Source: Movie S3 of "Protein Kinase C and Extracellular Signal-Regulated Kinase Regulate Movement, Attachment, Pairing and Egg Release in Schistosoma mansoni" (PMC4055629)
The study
The authors map active PKC and ERK in this parasite, then expose live adult worms in culture to drugs that raise or lower the activity of these kinases and watch the worms for up to 96 h.

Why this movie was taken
It shows worms kept in U0126, a drug that inhibits MEK, the kinase that activates ERK. Adult worms recovered from mice were placed as male-female pairs (3 to 6 pairs per well) in 24-well plates at 37°C, with medium and drug replaced daily. They were filmed in colour through a dissecting microscope; there is no fluorescent marker. Four panels, labelled by dose: 1 µM (top left), 5 µM (top right), 20 µM (bottom left), 50 µM (bottom right). Clips were taken at 1, 24, 48, 72 and 96 h; the time is printed above each panel. Both supplied frames read 96 h, so the order of the clips is unsure. No untreated panel in the supplied frames; no scale bar; playback speed not stated.

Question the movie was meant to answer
How do adult worms behave in U0126, and does this depend on dose and time?

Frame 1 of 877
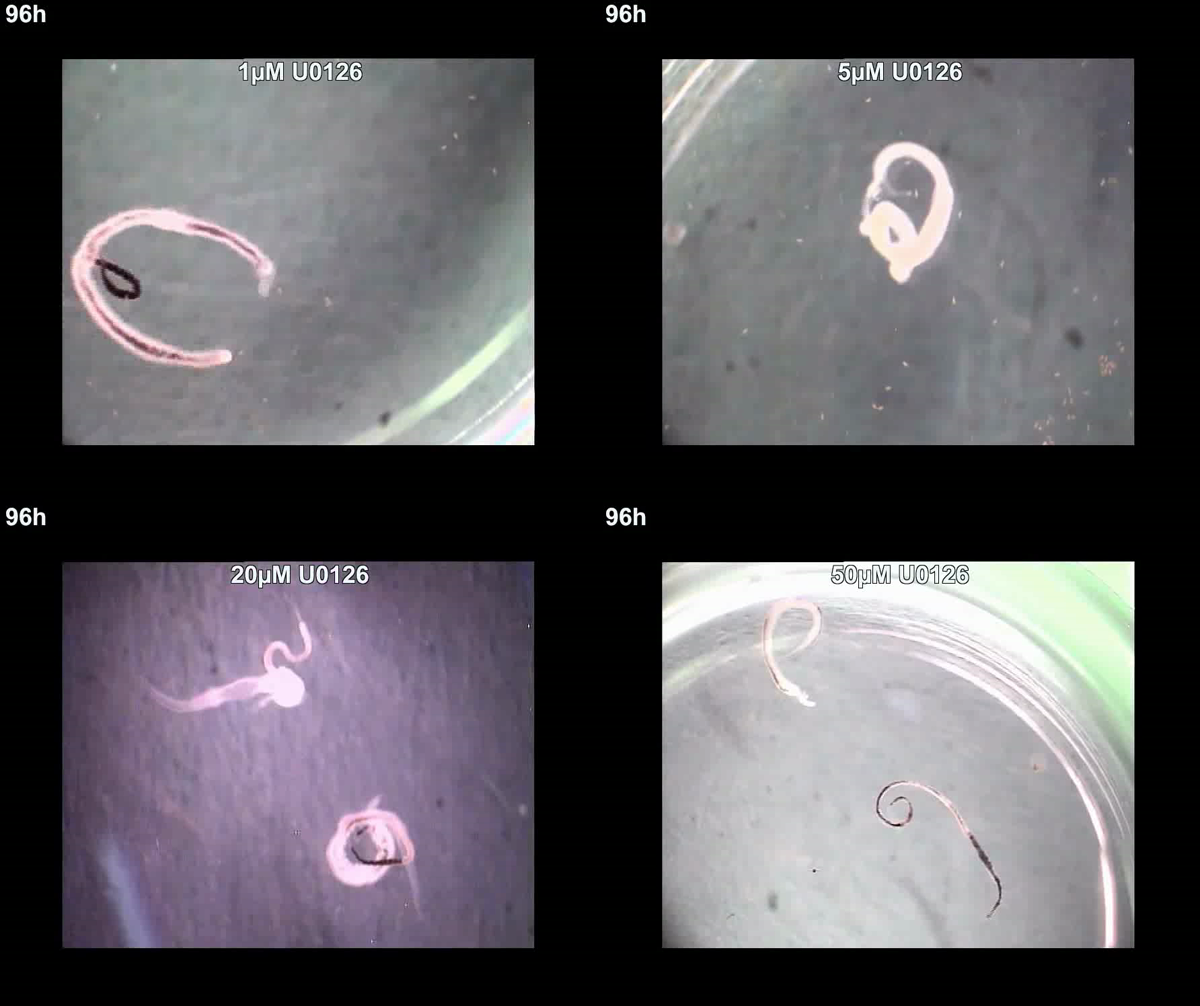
Adult *Schistosoma mansoni* normally live as pairs in the host's mesenteric veins. The stout, muscular male folds his body into a gynaecophoric canal that holds the slender female, and grips the vessel wall with his oral and ventral suckers. Body-wall muscle under nervous control drives holding, attachment and crawling; the female's gut looks dark because it stores pigment from digested blood. U0126 blocks MEK and so should lower ERK activity, testing whether these behaviours need that pathway.

After 96 h in drug, the worms differ between wells. At 1 µM a male still seems to hold his mate, whose dark body loops out of the canal midway along him. At 5 µM a thick, pale worm, probably a male, is tightly curled, and no dark female can be made out. At 20 µM one coiled group still includes a dark female, while a pale worm nearby is bunched into a knot with both ends free. At 50 µM a looped pale worm, probably a male, lies well apart from a thin, dark female coiled at one end. Neither has a partner, although with several pairs per well these two need not have been mates.

That fits weakened pairing at high dose, but with few worms, no untreated panel and a single still, neither motility nor death can be judged. Small specks at 1 and 5 µM may be eggs or debris.

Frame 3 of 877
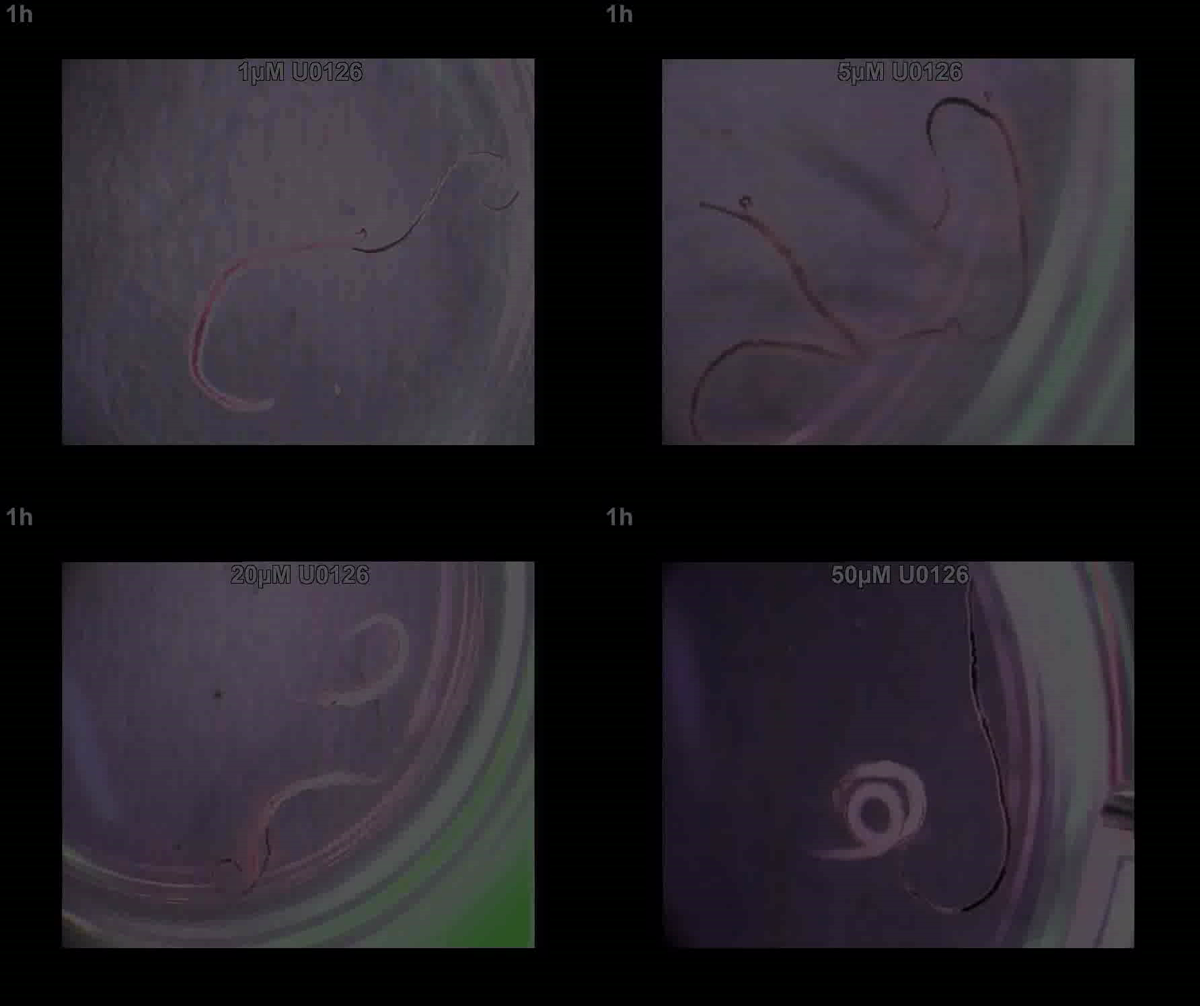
At 1 h, most couples at the lower doses are still joined. This frame's clock reads 1 h, so the 96 h image came out of sequence and the difference between them is not two frames of behaviour. At 1 µM, a long, relaxed male holds a dark female whose free part extends beyond a small projection, probably his ventral sucker. At 5 µM, worms are long and slender, and at least one female protrudes; the 96 h worm there was short, thick and curled. At 20 µM, one worm has a dark female partly exposed, while a second, pale worm curls with no dark female visible, although a thin pale strand leads from his front and could be the free front of a held mate.

At 50 µM, a male is already wound into a tight spiral, with a female stretched out along the well edge, so loss of hold at this dose need not take days. If drug-induced, it probably reflects fast neuromuscular or off-target effects rather than slow transcriptional ones: in rat neurons U0126 also blocks voltage-gated potassium channels at about 10 to 20 µM, which another MEK inhibitor does not (PMC5995919). Handling could also have parted them.

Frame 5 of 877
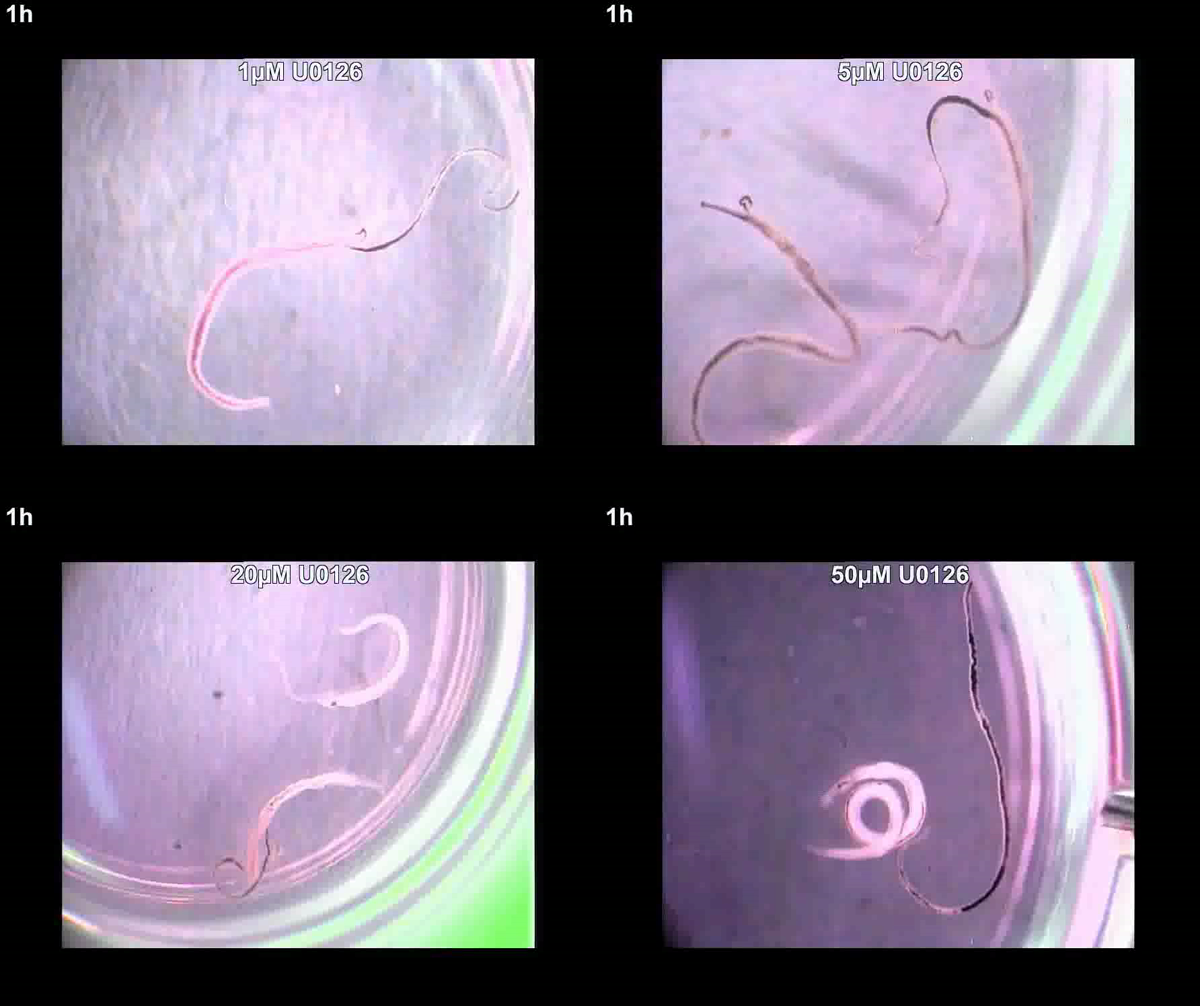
Little behaviour can be read here, because the clip is still fading in at 1 h and the worms' small apparent shifts are no larger than that blend. The clearer view shows how loosely the 50 µM worms are associated. Nearly all of the female lies outside the male along the well edge, and only her thin, pale end comes up against the outside of his spiral. The fine dark outline along his coils is probably the edge of his own body rather than a held partner, so his gynaecophoric canal is not seen to grip her, though a brief hold on the tip cannot be excluded.

The male's tight coil contrasts with the long, gently curved male at 1 µM. Sustained contraction of body-wall muscle on one side could produce such a coil, but worms also coil spontaneously. At 5 µM, two extended males each show a projecting probable ventral sucker, and at 20 µM a female's slender end curls free of her mate. Females that are still held therefore protrude at 1, 5 and 20 µM; in the study's untreated film held females protrude too, so protrusion alone does not indicate a drug effect.

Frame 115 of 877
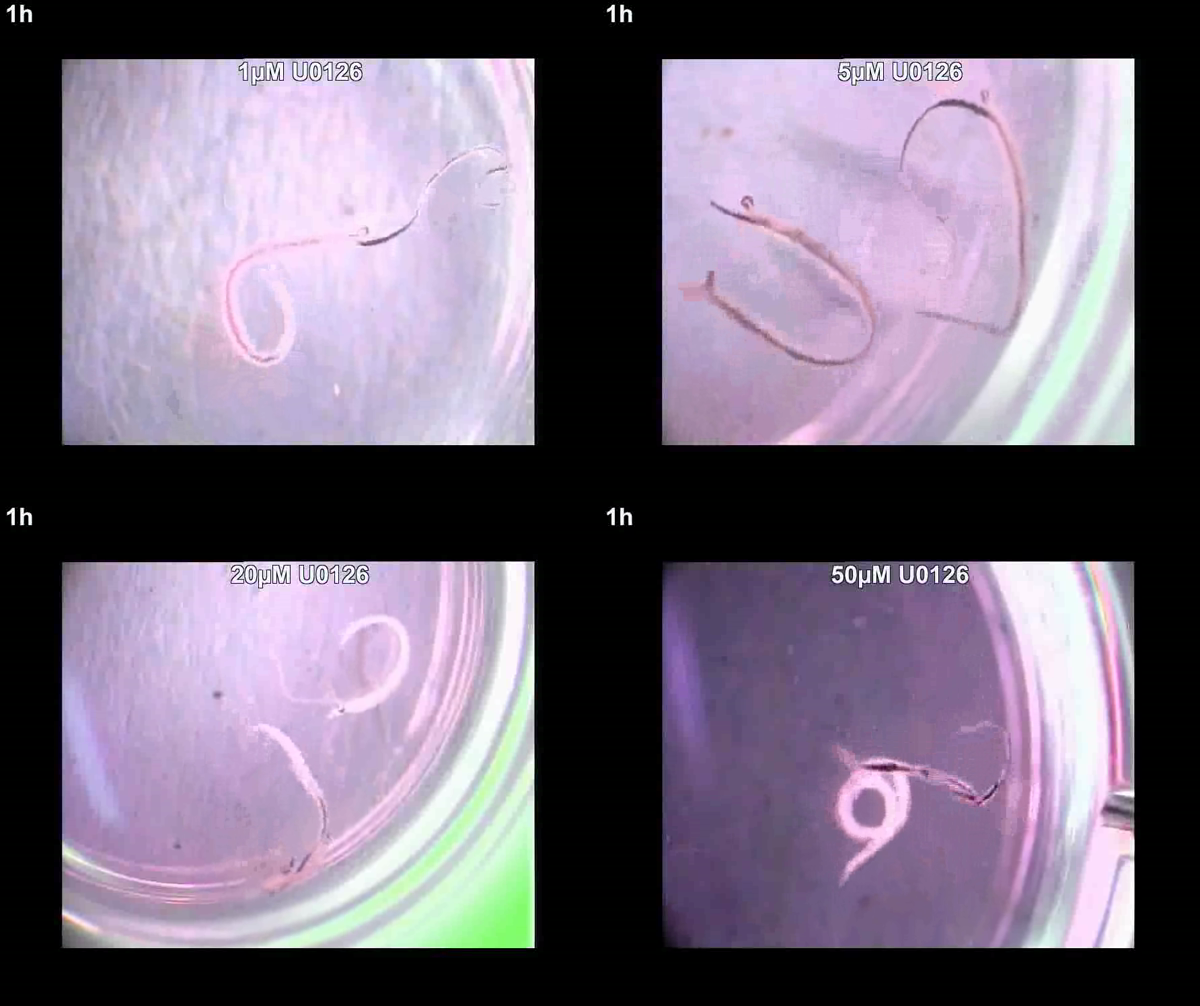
All four wells contain worms that can still bend their bodies after 1 h in U0126, so no dose has caused general paralysis. At 1 µM, the male's rear curls, opens and curls again into a loop while his front and probable ventral sucker hardly move, and the female stays joined. At 5 µM, one male sweeps his rear into a wide loop and the other swings his tail, both with nearly stationary fronts. Probably body-wall muscle contracts unequally on the two sides, with the suckers possibly anchoring the front. At 20 µM, the lower worm swings its pale part quickly round to the other side, while the upper one closes its curl into a ring and then reopens it.

At 50 µM, the male repeatedly loosens and tightens his spiral without fully unwinding, so it is not a fixed contracture. The female jerks her thin end away from the outside of his coil, folds double, and comes to lie across it, without being taken into his canal. Her vigorous bending shows working muscle. In other work 20 µM U0126 for 1 h did not suppress basal movement and raised that of females (PMC10522684), but with one couple here no drug effect on pairing is established.

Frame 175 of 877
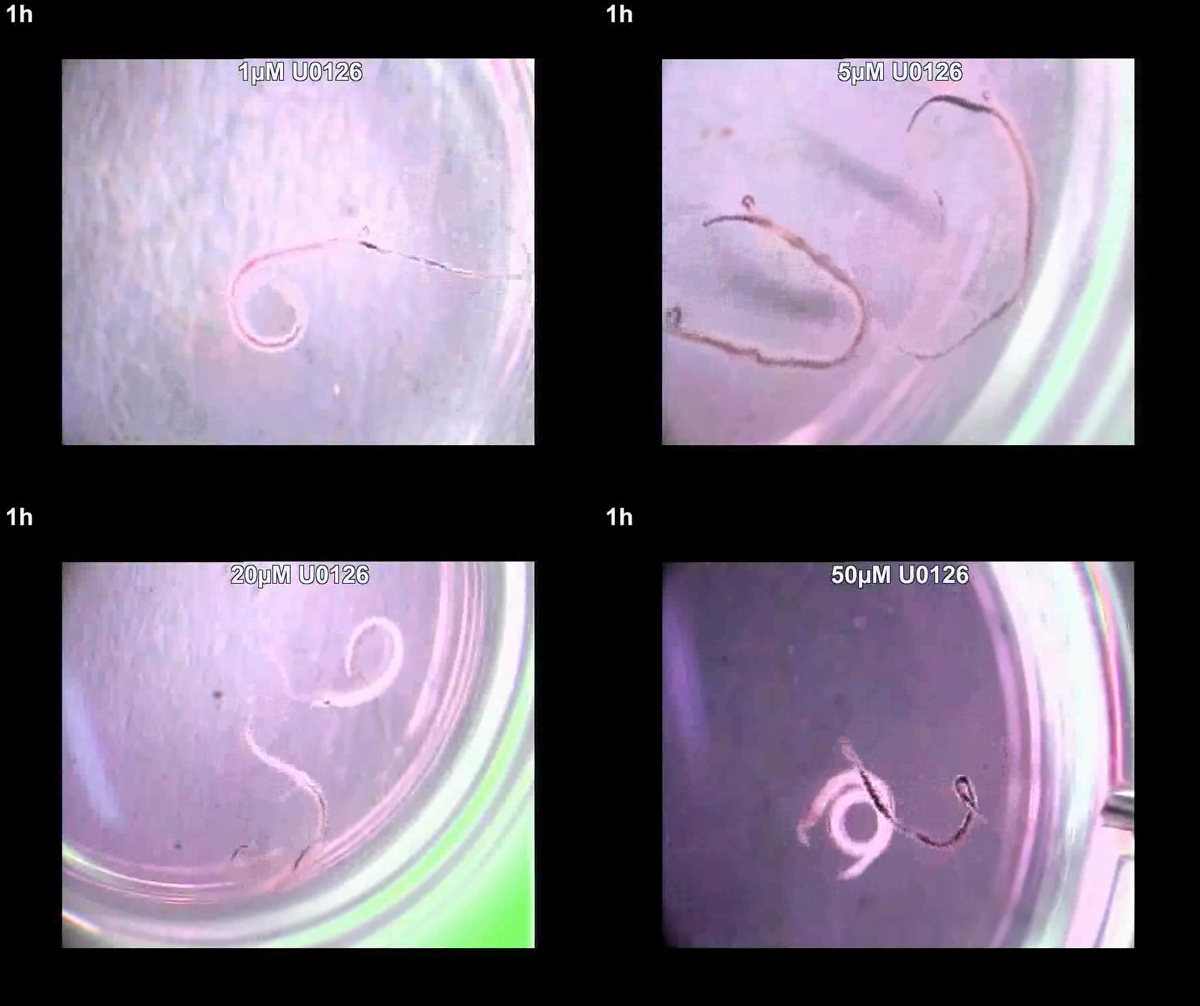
At 50 µM, both partners still have working muscle at 1 h but move independently. The male throws one end out of his spiral, winds up again, then extends an end on the far side, so muscle on one side of his body repeatedly wins over the other and then relaxes. The female loops her dark midbody, with clear space between her and the male, while her thin, pale end stays at the well edge. That end then comes away quickly and she folds across his coil. She is therefore outside his gynaecophoric canal, and this renewed contact is overlap, not visible re-pairing.

At 1 µM, the male tightens his rear coil while the female's free part swings and straightens, her other part apparently still held. At 5 µM, both worms shift their rears while their fronts stay nearly in place, again suggesting sucker anchorage. At 20 µM, the lower worm bends into an S. The wells differ mainly in posture and pairing, but without untreated worms, spontaneous coiling or handling could explain this.

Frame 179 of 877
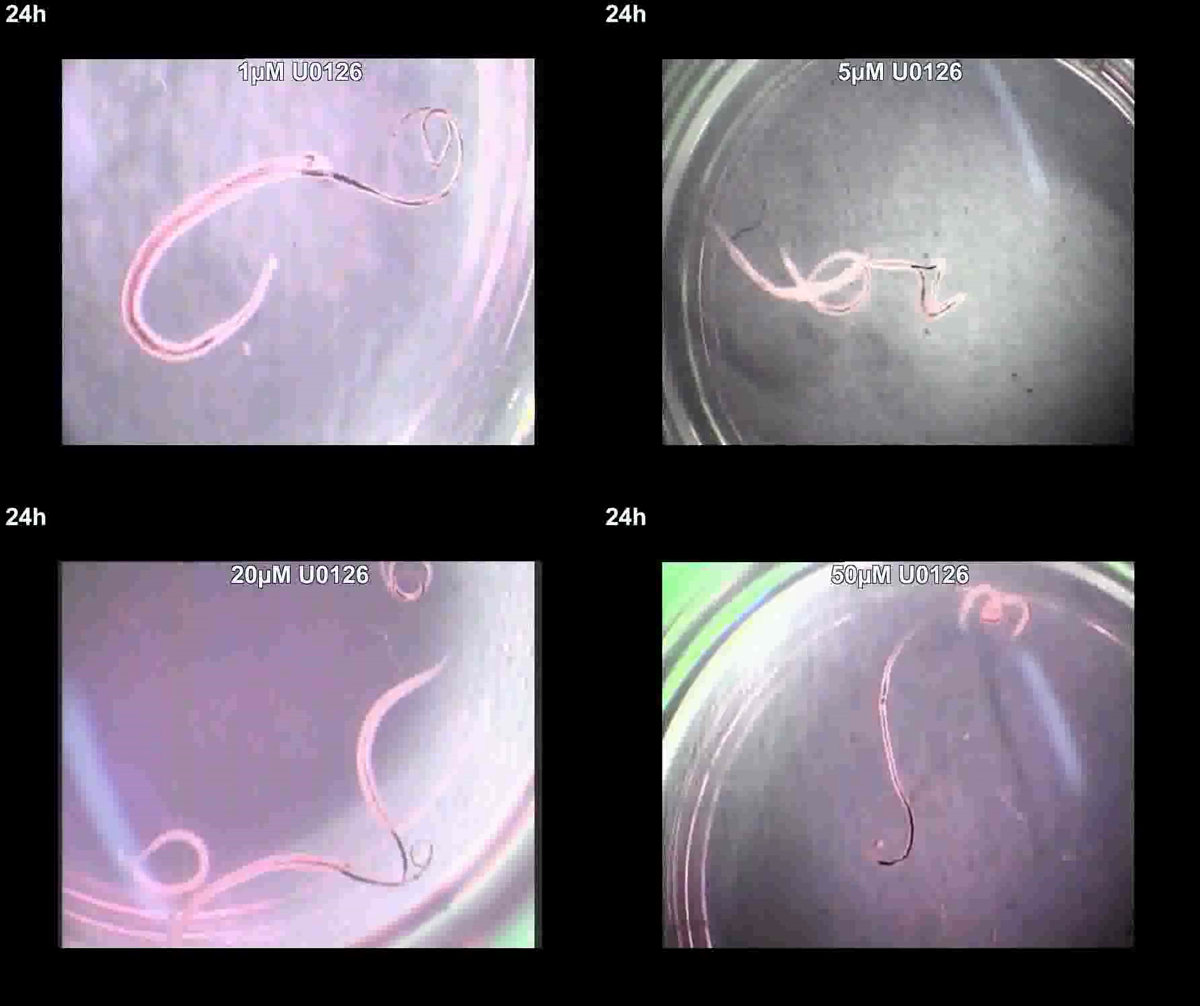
After 24 h in U0126, the worms still hold varied, curved body shapes, but pairing differs between wells. The change from 1 h is a cut between clips, which reaches the 50 µM well before its clock updates, so the new positions are not rapid movements and individuals cannot be followed across it.

At 1 µM, a couple is clearly intact: a dark line runs along the male's canal, and the female's free part emerges beside his probable ventral sucker. Body-wall muscle there still sustains the grip. At 20 µM, two pale, extended worms meet at slender dark parts, probably females protruding from their mates. At 5 µM, several pale bodies are tangled, and beside them lies a sharply bent body with dark lines inside pale edges, which may be a male carrying a female, so pairing there is unclear rather than lost.

At 50 µM, a slender worm, probably a female, lies extended away from a compact, arched worm, probably a male. That repeats the 1 h separation and fits weaker holding at high dose, without showing ERK is responsible. Motility cannot be judged yet.

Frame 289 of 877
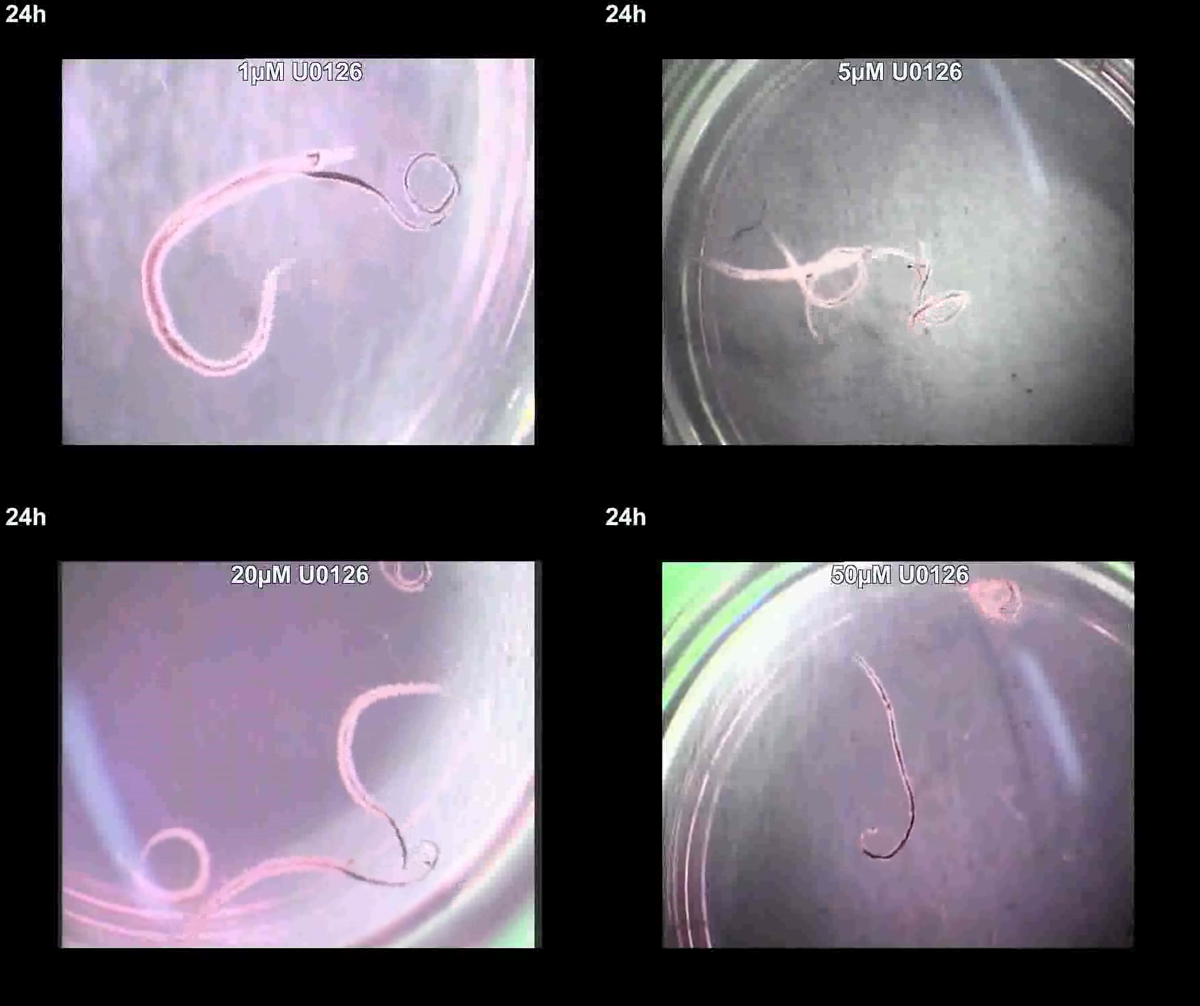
After 24 h in U0126, worms in every well can still contract and relax their body-wall muscle, so even 50 µM has not paralysed them. At 50 µM, the compact male swings one arm of his body out until its tip almost meets the stretched, pale front of the slender female, but neither takes hold. He then draws in to a tight coil and she quickly pulls her front back, leaving a clear gap. They come within reach with working muscle and do not pair, which favours altered holding, posture or mate response over paralysis, though a role for ERK remains unproven.

At 1 µM, the male curls his rear until it meets his own flank, then opens it and bends the tip outward, while his front lengthens beyond the probable ventral sucker. That extension probably comes from circular muscle squeezing the body longer, as in probing or crawling. His mate coils her free part into a ring without leaving his canal, so he can move and hold her together.

At 5 µM, the dark-marked body beside the tangle straightens, curves and folds again. As it opens out, dark lines show along a pale body and a short dark length projects near its pale front, so it is probably a male carrying a female. At 20 µM, the upper male mainly swings his free end over; his neighbour barely moves.

